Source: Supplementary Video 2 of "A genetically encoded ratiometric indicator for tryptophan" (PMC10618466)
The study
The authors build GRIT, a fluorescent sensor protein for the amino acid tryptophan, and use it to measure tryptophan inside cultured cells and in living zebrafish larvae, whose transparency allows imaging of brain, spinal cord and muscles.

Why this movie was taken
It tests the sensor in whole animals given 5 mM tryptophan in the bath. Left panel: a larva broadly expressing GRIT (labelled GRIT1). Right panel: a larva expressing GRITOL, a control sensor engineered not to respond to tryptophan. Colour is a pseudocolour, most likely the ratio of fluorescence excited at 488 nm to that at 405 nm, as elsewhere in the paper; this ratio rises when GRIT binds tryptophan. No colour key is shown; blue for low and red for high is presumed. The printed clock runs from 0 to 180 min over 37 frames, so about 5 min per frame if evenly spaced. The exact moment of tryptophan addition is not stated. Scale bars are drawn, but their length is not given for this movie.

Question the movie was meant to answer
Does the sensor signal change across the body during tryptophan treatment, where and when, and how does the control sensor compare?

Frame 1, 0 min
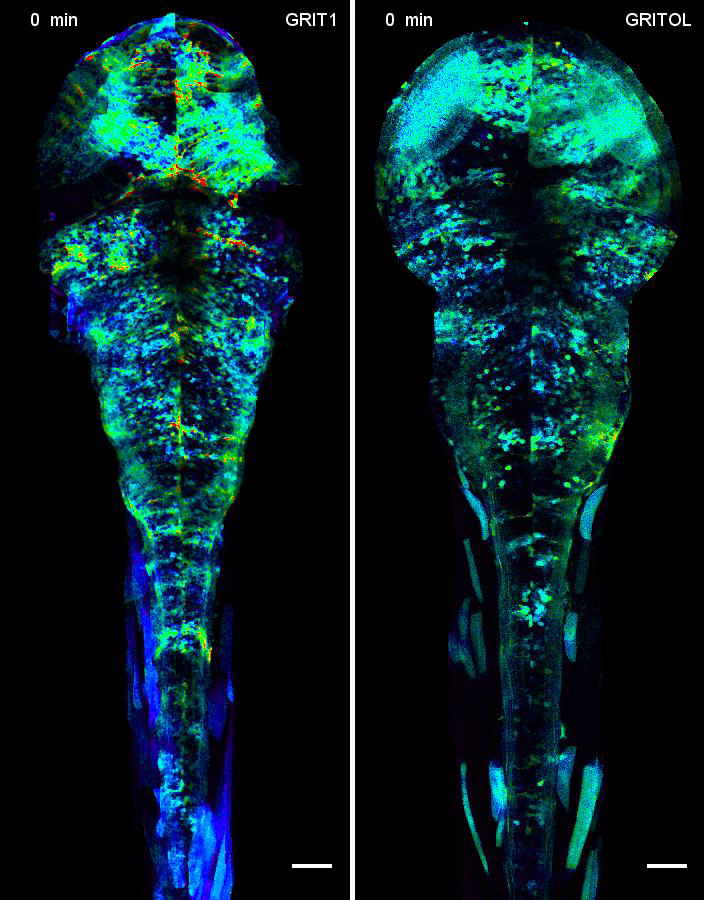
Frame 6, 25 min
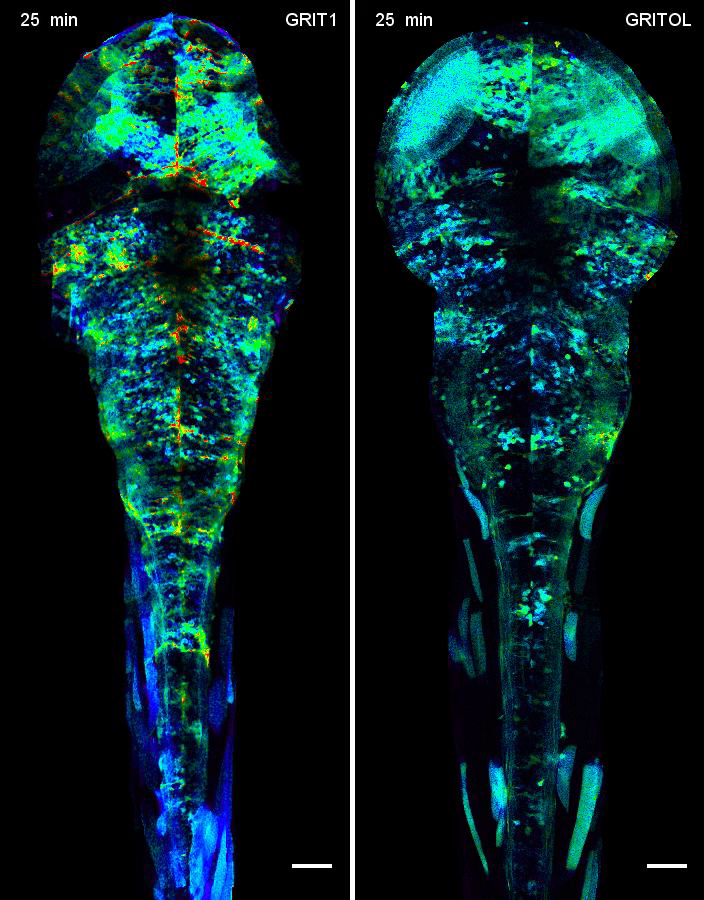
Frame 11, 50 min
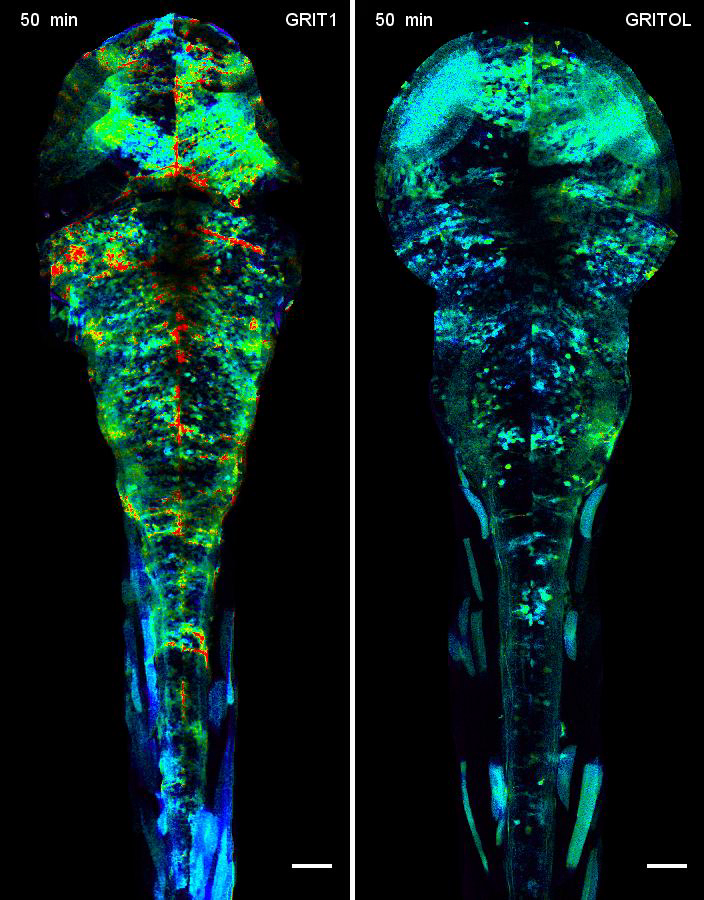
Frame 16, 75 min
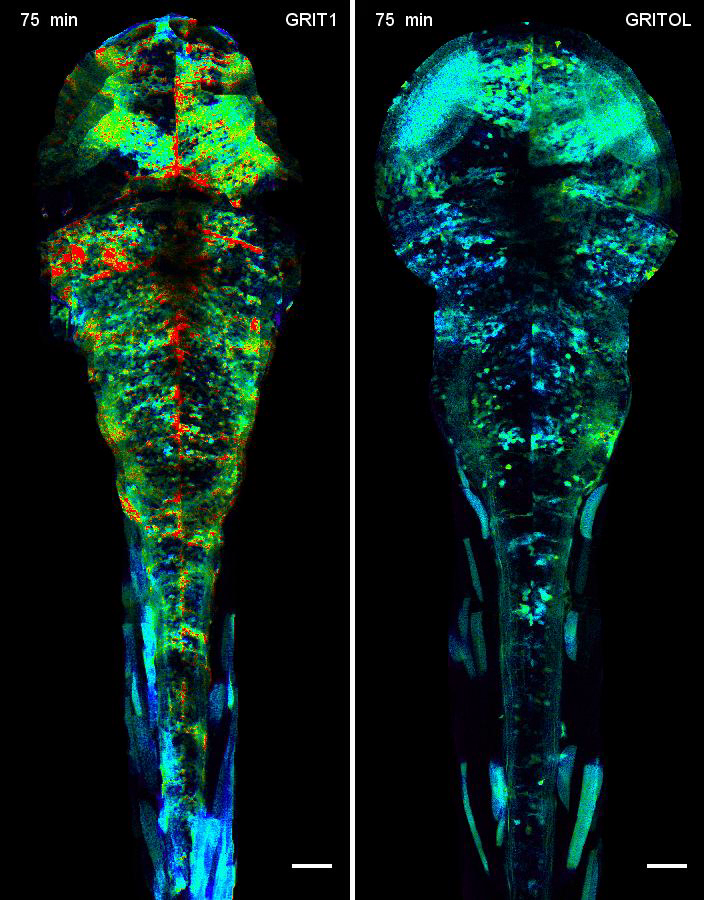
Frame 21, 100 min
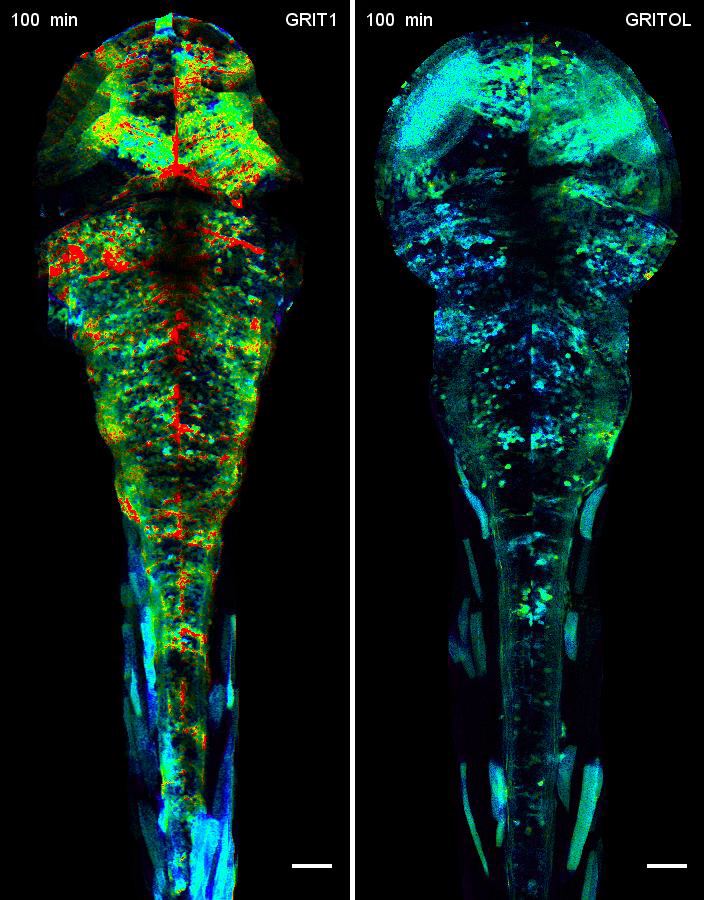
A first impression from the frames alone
Resting muscle looks poor in free tryptophan, fills promptly, then stops below neural tissue. Seen: GRIT muscle starts far below neural cells while GRITOL muscle does not. It rises on about the hindbrain schedule, stops by about 90 min, and stays lowest to the end. Established: growing muscle makes much protein, and tryptophan is usually the scarcest amino acid in protein. Inference: resting muscle may hold a small free pool because synthesis draws it down, and its low plateau may reflect a different import-use balance rather than slow supply. An altered GRIT response in muscle is the main rival.

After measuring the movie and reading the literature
Fish muscle reads lower tryptophan than brain
In one living zebrafish larva the tryptophan sensor reads lower in muscle than in brain, both before and after tryptophan is added, and muscle levels off at about the same time as the hindbrain; the source paper already measures and plots the low muscle level and its early plateau.

What cannot be settled comes first. The idea that protein synthesis drains the muscle pool needs a translation block, and a firm tissue comparison needs muscle-specific calibration or mass spectrometry. These files contain none of them.

What is seen is clear. In the one GRIT larva, 22 of 22 muscle tiles read below the lowest tenth of neural tiles, at the start and at the end. The gap holds at matched brightness, and muscle is blue in the paper's other movie too. After tryptophan, every muscle tile rises. Half of the rise is reached at about 45 min and 90% at about 80 min, the same as hindbrain. Muscle is ahead of midbrain in 20 of 22 tiles but ahead of hindbrain in only 8 of 22. So it keeps the hindbrain's timetable, as the first reader said, and it is not the earliest tissue overall. The late slope is nearly flat in 14 of 22 muscle tiles; posterior fibres still creep.

The control needs care. In the GRITOL larva 10 of 25 muscle tiles lie below the neural median, so there is no overall deficit. Yet its brightest muscle pixels are about 10% lower than neural ones, and the authors' pooled control cells are lower in muscle as well. Both sensors depend strongly on pH. By my estimate from the plots, correcting for the control cuts the resting ratio deficit from about 31% to about 21%. The published colour scales of the two panels also differ, so their colours cannot be compared directly.

The best reading is that larval muscle really holds less free tryptophan than brain. The authors calculate 111 against 206 uM at rest and 212 against 494 uM after loading, and histidine pushes muscle lower still, so its sensor has room to move. They plot this very experiment, stills and time course, in Fig. S4, and suggest in general terms that tissue metabolism differs. The finding is therefore in the source paper.

The proposed cause is weaker. Muscle holds more tryptophan than plasma (68 uM), and other amino acids drive tryptophan out of HeLa cells, so a transport set-point, or enrichment in brain, explains the picture at least as well. One measurement runs against the published one: fold changes from hue look alike in muscle and brain, whereas Fig. S4g shows a smaller fold in muscle. Clipping and a nonlinear colour scale make my version unreliable.

Observation confirmed in one larva, low muscle tryptophan supported by the paper's fish, synthesis explanation untested, novelty low.

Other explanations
1. Sensor or optical offset by tissue (pH, depth, background). For: pooled GRITOL muscle is lower, bright GRITOL pixels are lower, pH sensitivity is strong, calibration used mixed primary cells. Against: 10 of 25 GRITOL muscle tiles below the neural median is no overall deficit, and the pooled offset is smaller than the GRIT gap. About 15% as main cause; a part contributor is likely.
2. Different transport or exchange set-point. For: other amino acids drive tryptophan out of HeLa cells; muscle shares the hindbrain schedule but ends lower, so supply speed alone does not explain it. Against: not tested in muscle. About 50% as cause of the real difference.
3. Protein synthesis lowers the muscle pool. For: general biology only. Against: muscle (111 uM) is above plasma (68 uM), which is no sign of depletion below supply. About 15%.
4. Brain enriched rather than muscle poor. For: brain 206, muscle 111, plasma 68 uM. Compatible with 2. About 25%.
5. Display clipping or brightness. Against: muscle never clips, and the gap holds at every brightness. Under 3%.

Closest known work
Nearest: PMC10618466 (opened, source): same experiment, same tissue order, same early muscle plateau. Left as new: only that muscle timing matches hindbrain rather than leading all neural tissue (one larva), and the untested synthesis idea.
PMC11164930 (opened): its correction, funding only.
PMC11429597 (opened, passages): adult trout, kynurenic acid lowest in muscle (0.81 ng/g); a different molecule, brain not listed.
PMC4773154 (opened, passages): pigs, high leucine lowers brain tryptophan; supports transporter competition; not fish, not live.
PMC3795875 (not opened, abstract only): fetal sheep muscle amino acids and growth; a lead only.

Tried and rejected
My own first claim that muscle settles sooner than neural tissue in general: narrowed, because only 8 of 22 muscle tiles reach 90% before the hindbrain median. Brightness confound: rejected. Repeated frames: none seen. Saturation: in neural tissue only. Fold change by hue: looks alike in both tissues (muscle 1.45-1.71, neural 1.63-1.77), against the smaller muscle fold in Fig. S4g; the hue scale is nonlinear and neural tissue is clipped, so this movie cannot confirm the fold difference. Absolute colour across panels: rejected, published scales are 0-2.5 and 0-1.5. Five searches found no independent live brain-muscle tryptophan comparison in fish.

